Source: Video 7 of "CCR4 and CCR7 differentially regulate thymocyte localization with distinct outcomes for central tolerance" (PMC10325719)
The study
The authors ask how the chemokine receptors CCR4 and CCR7 affect where developing mouse T cells (thymocytes) go in the thymus after positive selection, using sorted thymocyte subsets from wild-type and receptor-deficient mice placed on live thymic slices.

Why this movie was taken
It covers the most mature subset tested, CD4 single-positive M1 + M2 thymocytes. Wild-type cells (red, CMTPX dye) and Ccr4−/− cells (blue, Indo-1 AM dye) were put together on one slice from a pCX-EGFP mouse, which expresses EGFP ubiquitously (green); cortex and medulla are told apart by stromal cell shape and EGFP intensity, and are labelled and outlined. Two-photon maximum intensity projections through 40 µm depth, every 15 s for 15 min, at least 1 h after cells were added. Left: no tracks. Right: same field with cell tracks, colour-coded for elapsed imaging time (so track colour is not genotype). A scale bar is drawn but its value is hard to read.

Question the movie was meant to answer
How are wild-type and Ccr4−/− cells of this subset distributed between cortex and medulla, and how do they move?

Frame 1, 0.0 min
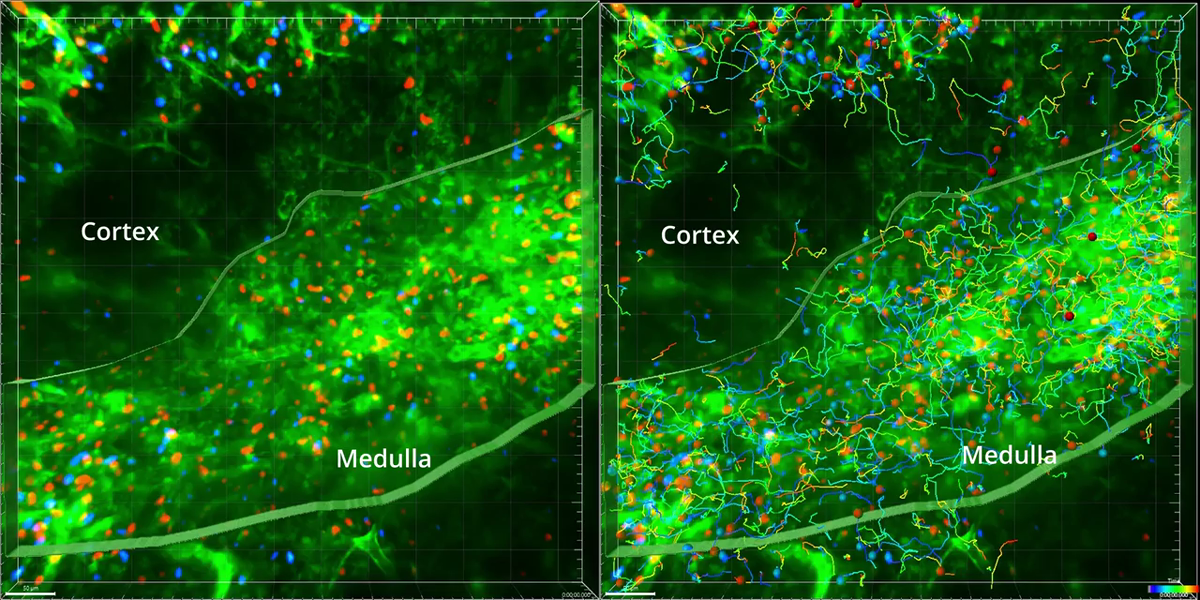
Mature CD4 single-positive thymocytes of both genotypes have already gathered in the medulla, at least an hour after being placed on the slice. The EGFP-expressing stroma shows the compartments: a dense, bright medullary network beside a darker cortex with sparse processes. CMTPX-labelled wild-type and Indo-1-labelled Ccr4−/− cells mingle throughout the medulla, while the adjacent cortex holds only scattered cells. A second group of both genotypes sits at the far cortical side among bright, fibrous stroma, possibly the capsule, a septum or perivascular tissue.

From other work, CCR4, which senses CCL17 and CCL22, appears early after positive selection, before CCR7, which senses CCL19 and medullary CCL21, and is absent from the most mature CD4 single-positive cells (PMC4105241). In the medulla, cells crawl among epithelial and dendritic cells that display self-antigens, which supports tolerance. The experiment asks whether this late subset still needs CCR4; retained CCR7 could probably suffice.

Losing CCR4 clearly does not prevent entry, but accumulation may not be equal. Wild-type cells outnumber Ccr4−/− cells about 2.4 to 1 in the medulla and only about 1.3 to 1 in the cortex, a contrast that does not depend on the input ratio. One slice and two different dyes cannot make this a CCR4 effect. The tracks, already drawn for the whole recording, are mostly winding within the medulla, as expected of local scanning.

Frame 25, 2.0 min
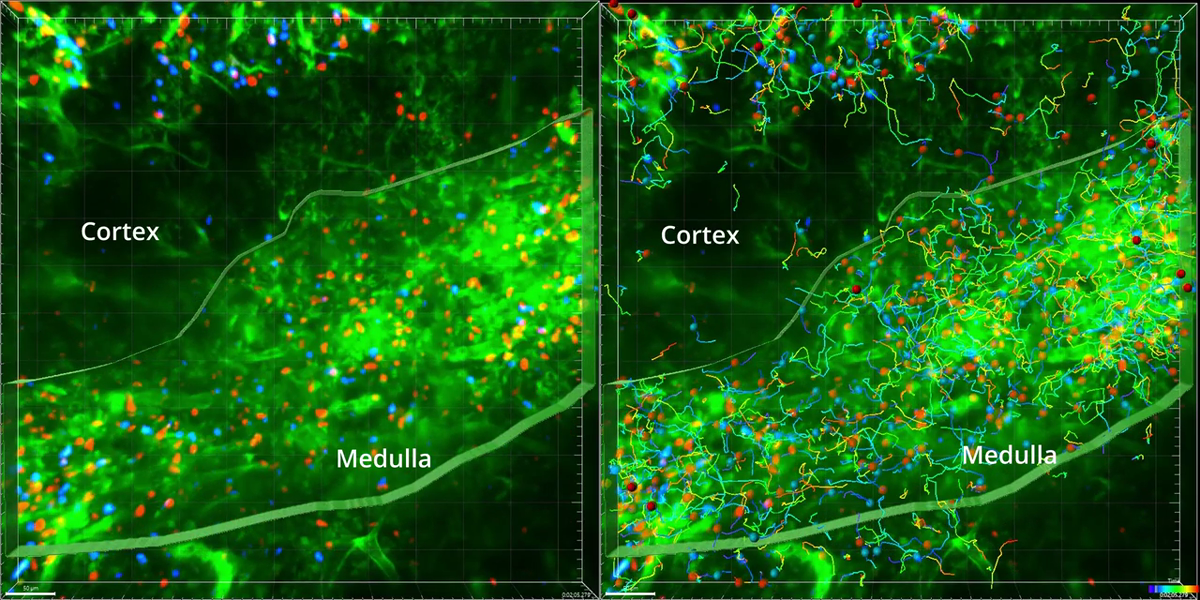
Wild-type and Ccr4−/− thymocytes are actively crawling through the medulla, yet the population stays where it was. Against nearly stationary EGFP-expressing stroma, CMTPX- and Indo-1-labelled cells change position and local groupings loosen and re-form, while the medulla stays crowded and the neighbouring cortex sparse. No collective flow across the boundary appears in either genotype, so this looks like a settled distribution maintained by moving cells rather than by arrest.

Individual cell movement of this kind needs continual actin remodelling. In other studies, CCR7 ligands and other medullary cues promote rapid thymocyte motility; retained CCR7 signalling could explain why Ccr4−/− cells still move here, though this movie does not test that. Crawling probably lets cells sample many antigen-presenting cells. Apparent merging of the two dyes may only be cells overlapping through the 40 µm projection, so it does not show contact. Two minutes by eye cannot establish equal speeds.

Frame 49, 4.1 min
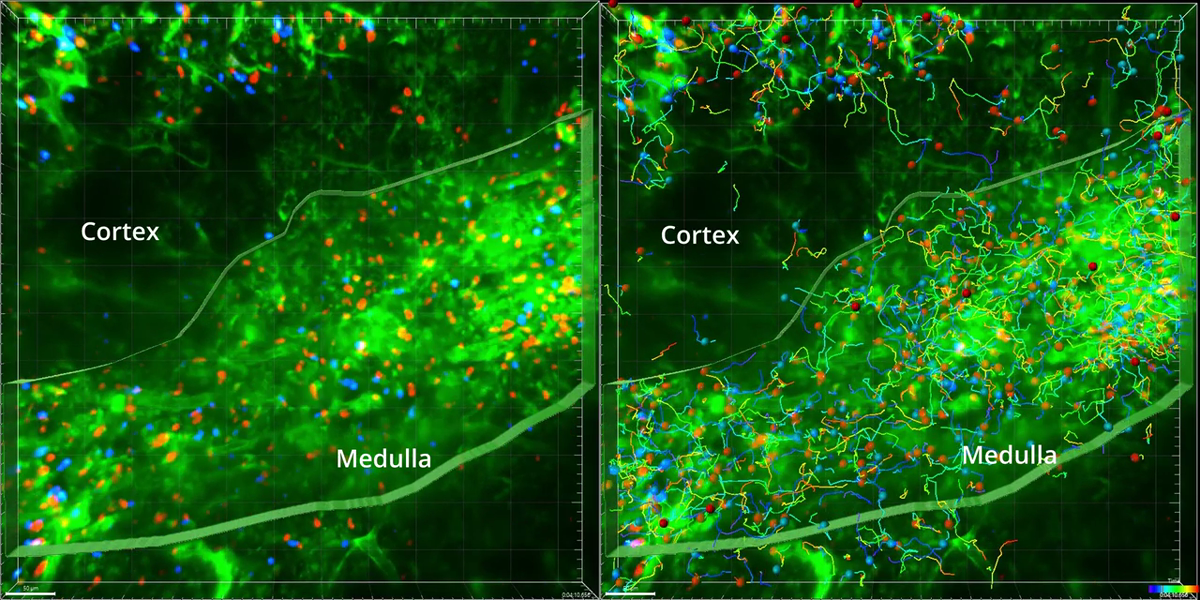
Thymocytes in the medulla are not all moving alike: some crawl steadily while others linger or draw together. Near the cortical border, CMTPX-labelled wild-type signal stays against one bright EGFP-expressing body, as it has since the start. On the border itself an Indo-1-labelled Ccr4−/− cell has also kept its place from the first frame, so lingering is not confined to cells with CCR4. Deeper in, separate wild-type cells converge into a tight cluster over about a minute and a half, then only about two closely placed bodies remain, while nearby cells of both genotypes rearrange.

Lingering and clustering may reflect a contact with an antigen-presenting cell, local chemokine or adhesion, or simple crowding. EGFP is expressed ubiquitously, so it cannot identify the partner, and overlap in the projection does not prove touch. In other work, medullary thymocytes slow when they recognise self-antigen, and Indo-1 was used to report the calcium rise (PMC6525199); no calcium or receptor signal is reported here, and Indo-1 serves only as a tracking dye.

The medulla stays crowded and the adjacent cortex sparse, with no net movement of either genotype across the border. This supports the earlier reading of a settled distribution.

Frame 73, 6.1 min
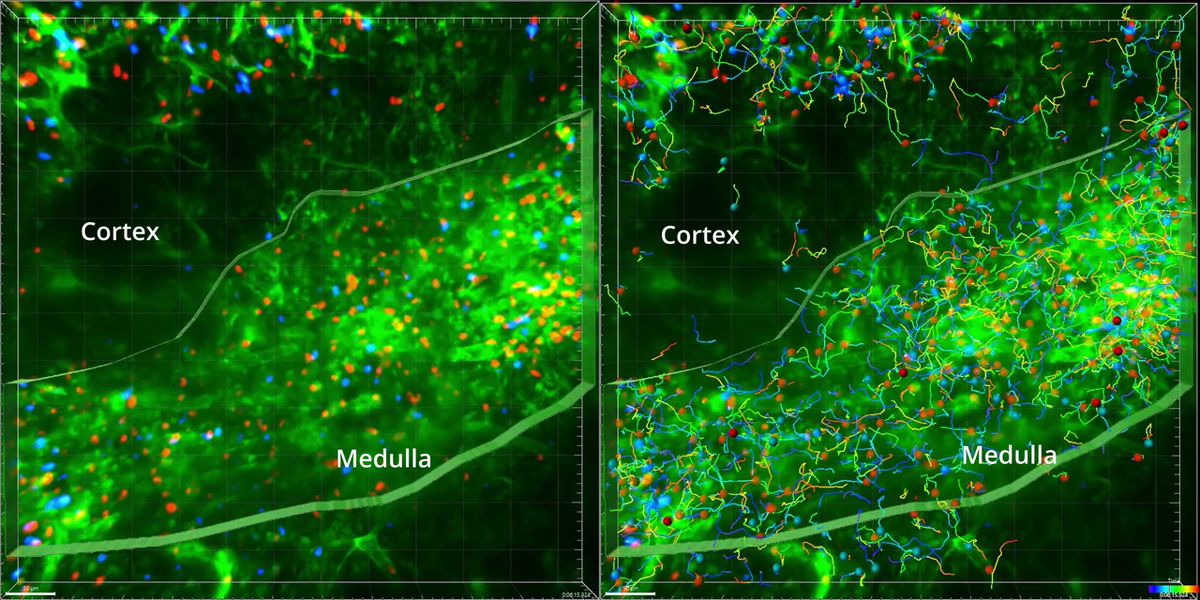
Ccr4−/− cells linger as readily as wild-type cells, and sometimes in the same place. An Indo-1-labelled Ccr4−/− cell moves up to the bright stromal body near the border where CMTPX-labelled wild-type signal has stayed, and both then hold there. On the border, the Ccr4−/− cell present since the start has still moved no more than about its own width. Two or three more Ccr4−/− cells stay packed together among bright stroma near the opposite edge of the medulla. Local adhesion or a stromal contact could hold all of these, though a poorly motile or damaged cell would look the same.

Elsewhere associations are brief, as expected when crawling cells pass one another. Both genotypes remain crowded in the densest EGFP-expressing region, probably because shared chemokine or adhesive cues favour it; CCR7 ligands are candidates, but none is visualised.

In the cortex, one wild-type cell brightens just outside the border, crawls toward the medulla and by the end lies on the line. Exchange across the border is therefore still going on cell by cell, while the compartment pattern persists.

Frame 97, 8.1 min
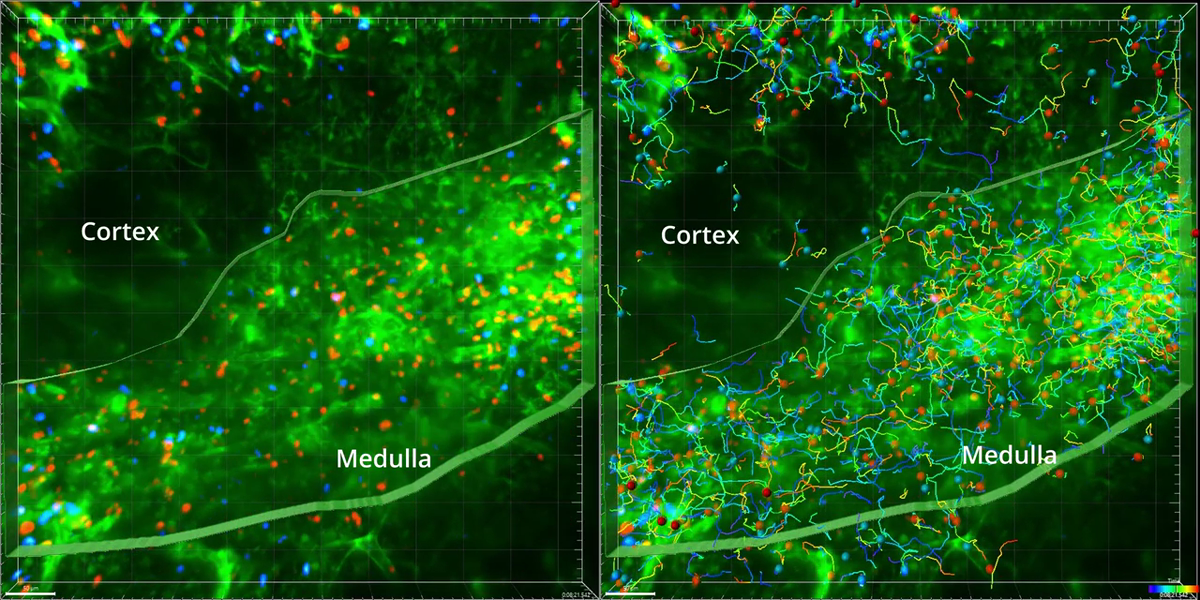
The medulla keeps its thymocytes while the cells continually change neighbours, and a cell from outside joins them. The wild-type cell that lay on the border crosses it within about a minute and crawls on into the medulla, so entry continues even in this settled population. A loose wild-type group beside the bright central stroma holds together for the first minute, then spreads apart, and Ccr4−/− cells gathered in the densest EGFP-expressing region also separate. Both genotypes stay crowded there, so retention does not require any one cell to stay put. Chemokine or adhesive cues spread through the medulla probably keep turning cells back, with CCR7 ligands as plausible but unseen contributors.

The Ccr4−/− cell on the border has stayed within about 10 µm of its starting place since the recording began, more than eight minutes. Wild-type and Ccr4−/− signal both remain beside the bright border stroma. Such persistence suits firm adhesion better than a passing encounter, although poor viability remains possible.

In the cortex, one wild-type cell crawls away from the medulla while another nearby stays almost in place. Having CCR4 therefore does not send every cortical cell inward over minutes.

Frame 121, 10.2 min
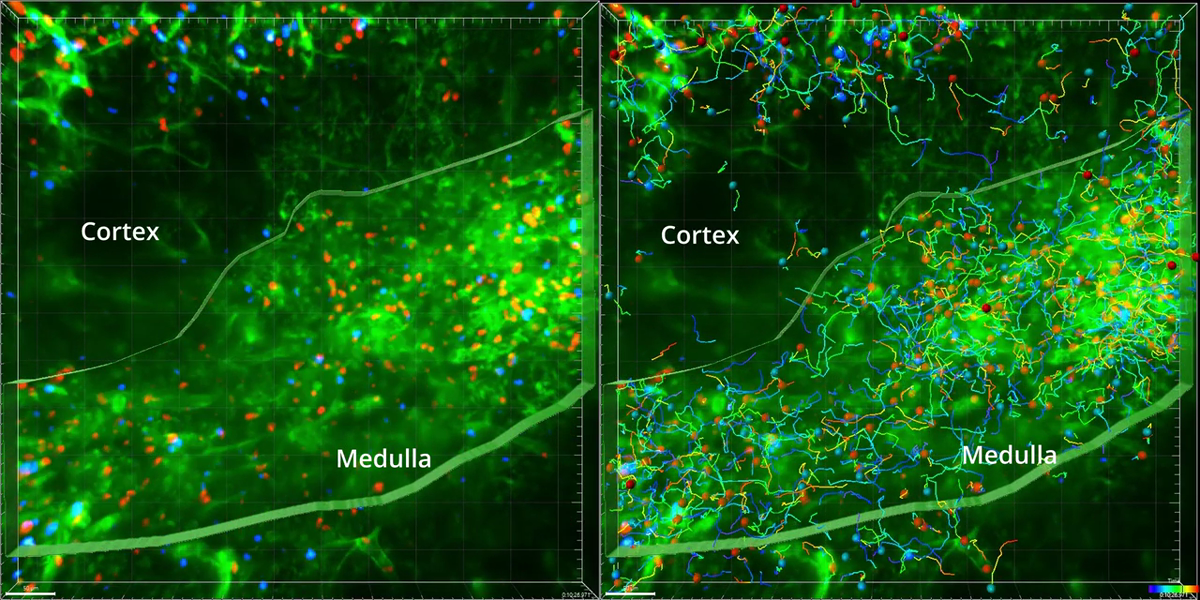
Contacts in the medulla are turning over at different rates, so the crowd contains both passing and lingering thymocytes. Beside the bright border stroma, the wild-type signal spreads away and thins after about nine minutes in place, suggesting that this long stay, if it was the same cell, was reversible. This fits a temporary contact better than permanent attachment or cell death. The Ccr4−/− cell next to it stays on beside the same stroma, so partners at one site leave independently.

Deeper in, wild-type and Ccr4−/− signals stay together for the whole interval while nearby wild-type cells scatter. Another mixed pair separates within the first minute. A shared stromal niche or antigen-presenting cell might hold both genotypes, but projected overlap cannot show that they touch it.

At the edge, the other long-resident Ccr4−/− cell still barely moves. A wild-type cell crawls toward the cortex and dims while still inside the medulla, perhaps by leaving the imaged depth. The compartment pattern is unchanged, so individual movement is still producing no visible net exit of either genotype.

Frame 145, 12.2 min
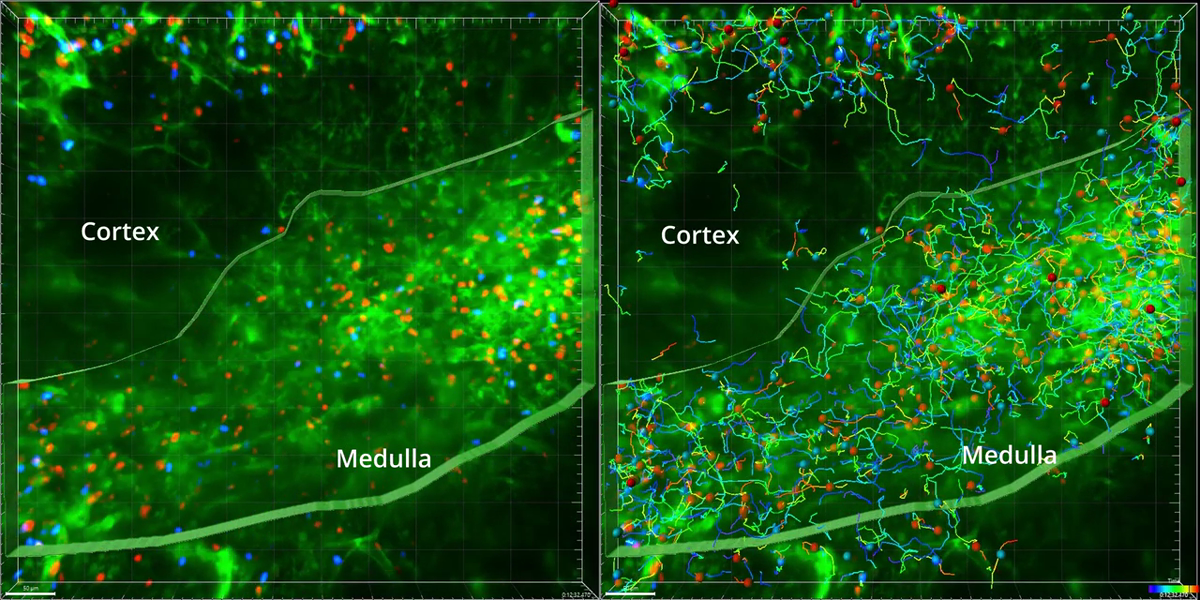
A wild-type thymocyte probes the edge of the medulla from inside. The CMTPX-labelled cell crawls along the inner side of the cortical border, reaches the line about a minute into this interval and steps just outside it, then halts there without entering the open cortex. It stops beside the Indo-1-labelled Ccr4−/− cell that has kept almost the same place since the recording began, so the two signals nearly touch in projection. Loss of an outward path, a shared adhesive site or a medullary retention cue could stop it, though poor viability remains possible for the long-stationary cell.

Inside the dense EGFP-expressing stroma, encounters are shorter. A tight wild-type group breaks up within a minute, and a few Ccr4−/− cells draw together at the lower edge of this stroma and remain close. Cells lacking CCR4 therefore still move and gather. Both genotypes stay concentrated there as members change, which continues to fit retention by cues other than CCR4 alone, probably including unseen CCR7 ligands.

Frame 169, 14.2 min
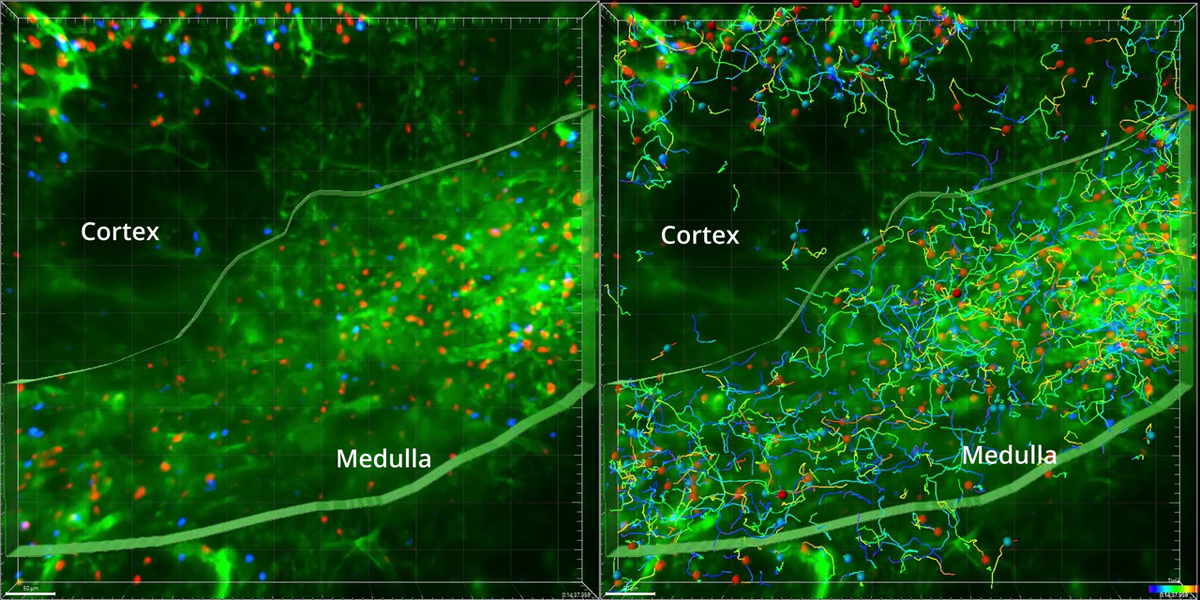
The medulla takes back a wild-type thymocyte that had stepped out. The CMTPX-labelled cell leaves its Ccr4−/− neighbour, recrosses the border within about a minute and crawls inward, having been outside for little more than a minute. Its turn is what a medullary retention cue would produce, although one random reversal would look the same. The Ccr4−/− cell stays put, as it has since the start.

Thymocytes of both genotypes otherwise keep lingering and moving on. A group of Indo-1-labelled Ccr4−/− cells at the lower edge of the dense stroma holds nearly the same place and has wild-type cells close by at the end. In the central stroma, a mixed group persists for about a minute, then disperses or leaves the imaged depth. Elsewhere on the border, a different Ccr4−/− cell comes up from the medullary side and by the end lies just beyond the line.

The medulla remains crowded with both genotypes and the adjacent cortex sparse, but wild-type cells still outnumber Ccr4−/− cells more in the medulla than in the cortex. CCR4 is therefore not essential for medullary accumulation here, whereas equal accumulation is not shown. CCR7 may be what suffices, but it is not tested.

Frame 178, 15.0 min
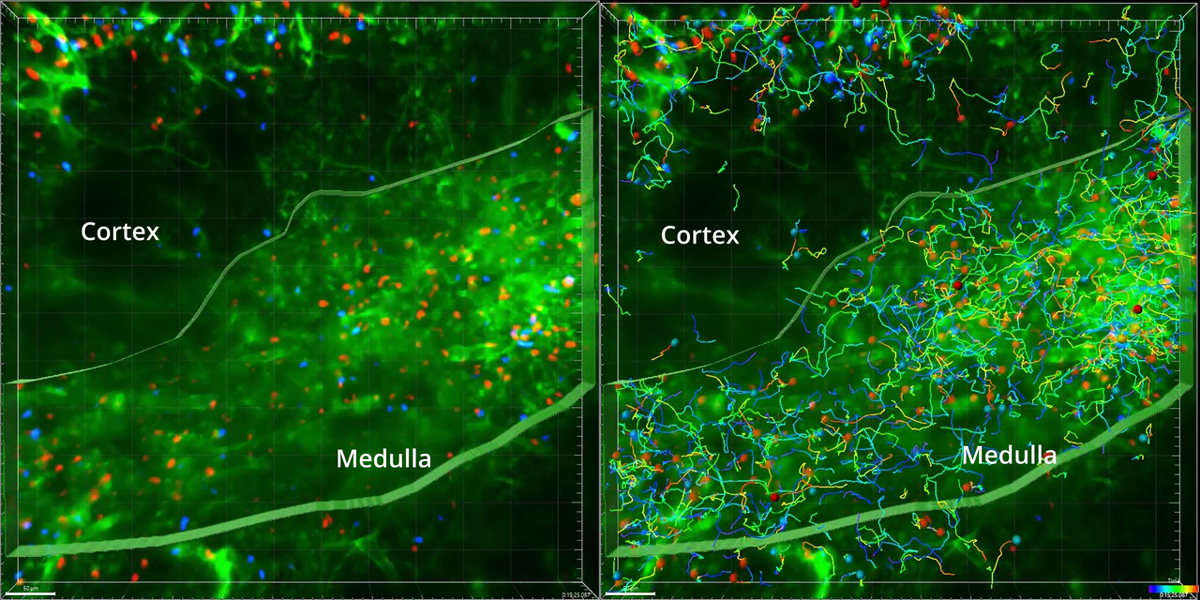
Ccr4−/− thymocytes continue to gather with wild-type cells in the medulla right to the end of the recording. At the lower edge of the dense EGFP-expressing stroma, the mixed group first tightens, then loosens over these last 45 seconds or so without dispersing, while nearby wild-type cells change position. The cells in it are probably jostling within a shared adhesive, chemokine-rich or antigen-presenting niche, though overlap in depth could exaggerate the crowding.

At the border the two behaviours sit side by side. The Ccr4−/− cell that just came out of the medulla moves on into the adjacent cortex by about one more cell width. The long-lingering Ccr4−/− cell, at a different part of the border, ends only about 6 µm from where it began. A third stays pressed against bright border stroma. So a few cells do leave, but not as a stream.

Both genotypes finish concentrated in the medulla, with the adjacent cortex sparse. CD4 single-positive M1 + M2 cells can therefore accumulate and crawl there without CCR4, although wild-type cells remain more strongly enriched in this slice. CCR7 is the likely alternative from other work, but remains untested here.

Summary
Mature CD4 single-positive thymocytes had already accumulated in the medulla at 0.0 min, at least an hour after addition. Wild-type and Ccr4−/− cells crawled among the EGFP-expressing stroma along winding paths, at roughly 9–10 µm/min. The adjacent cortex stayed sparse, while a second mixed group occupied bright, fibrous stroma farther out.

Cells of both genotypes gathered, separated and changed neighbours without visible net flow across the border, but single cells did cross. By the frame clock, one wild-type cell entered from the cortex at about 5.5–7 min. Another stepped out at about 11.5 min and was back inside by 13.3 min. A Ccr4−/− cell moved out in the last minute or so. Some cells lingered: wild-type signal beside border stroma dispersed around 9 min, and one Ccr4−/− cell kept its place on the border for the whole recording. A mixed group remained in the dense stroma at the end (15:25).

The medulla therefore seems to hold a moving population, probably through chemokine and adhesive cues. In other work, CCR7 guides mature thymocytes, but its role was not tested here. Medullary signals dim and detected medullary cells fall by roughly 30%, in places with a loss of stromal detail, so focal drift or bleaching probably explains some disappearances.

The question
Both genotypes are concentrated in the medulla, so CCR4 is not required for accumulation of this subset. They are not equally concentrated in this slice. Over the movie, wild-type density was about 3.7 times higher in medulla than in all visible cortex, and Ccr4−/− density about 1.9 times higher. Wild-type cells outnumbered Ccr4−/− cells 2.4–3.0 to 1 in medulla but only 1.3–1.5 to 1 in cortex, which does not depend on the input ratio. In the companion movies of earlier subsets, both genotypes were less concentrated in the medulla (about 1.5-fold for wild type, 1.0-fold for Ccr4−/−). A residual CCR4 contribution is one reading; slice choice, dye effects without a dye swap, and what counts as cortex are others. An in vivo competition study found comparable medullary access (PMC4105241).

Motility is similar: when only well-separated cells are compared, so that cell identities are less likely to be confused, median speeds are about 10 µm/min for wild type and 9 for Ccr4−/−, with no clear difference. Entry happened before recording, so a delayed arrival would be missed.

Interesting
1. Both genotypes also gather in bright, fibrous stroma at the far cortical side, throughout the movie, and move more slowly there (medians about 5–8 µm/min). This could be a capsular, septal or perivascular niche, or cells trapped after being added. The accumulation is clear; its cause is uncertain. Collagen, laminin and vessel staining, with fixed or pertussis toxin-treated cells as controls, would help separate these.

2. Cells look increasingly confined to the densest EGFP-expressing stroma late in the movie, but its numbers do not rise: detected cells there stay level for Ccr4−/− and fall slightly for wild type, while detectable cells in the rest of the medulla fall and the signals dim. The late contrast is thus probably mostly optical, on top of an uneven distribution present from the start. Local CCR7 ligands, adhesion or antigen-presenting cells might explain that distribution. Deeper three-dimensional counts with CCL21, epithelial and dendritic-cell markers, plus CCR7 blockade, would test this.

3. A Ccr4−/− cell stays within about 11 µm of its starting place on the border for all 15 min, while a wild-type cell crawls up beside it, pauses and returns to the medulla. The resident cell may be adhering, engaging antigen or dying. Persistence is clear, but its cause is unknown. Viability dye, ratiometric calcium imaging and integrin or MHC-II blockade would distinguish these possibilities.

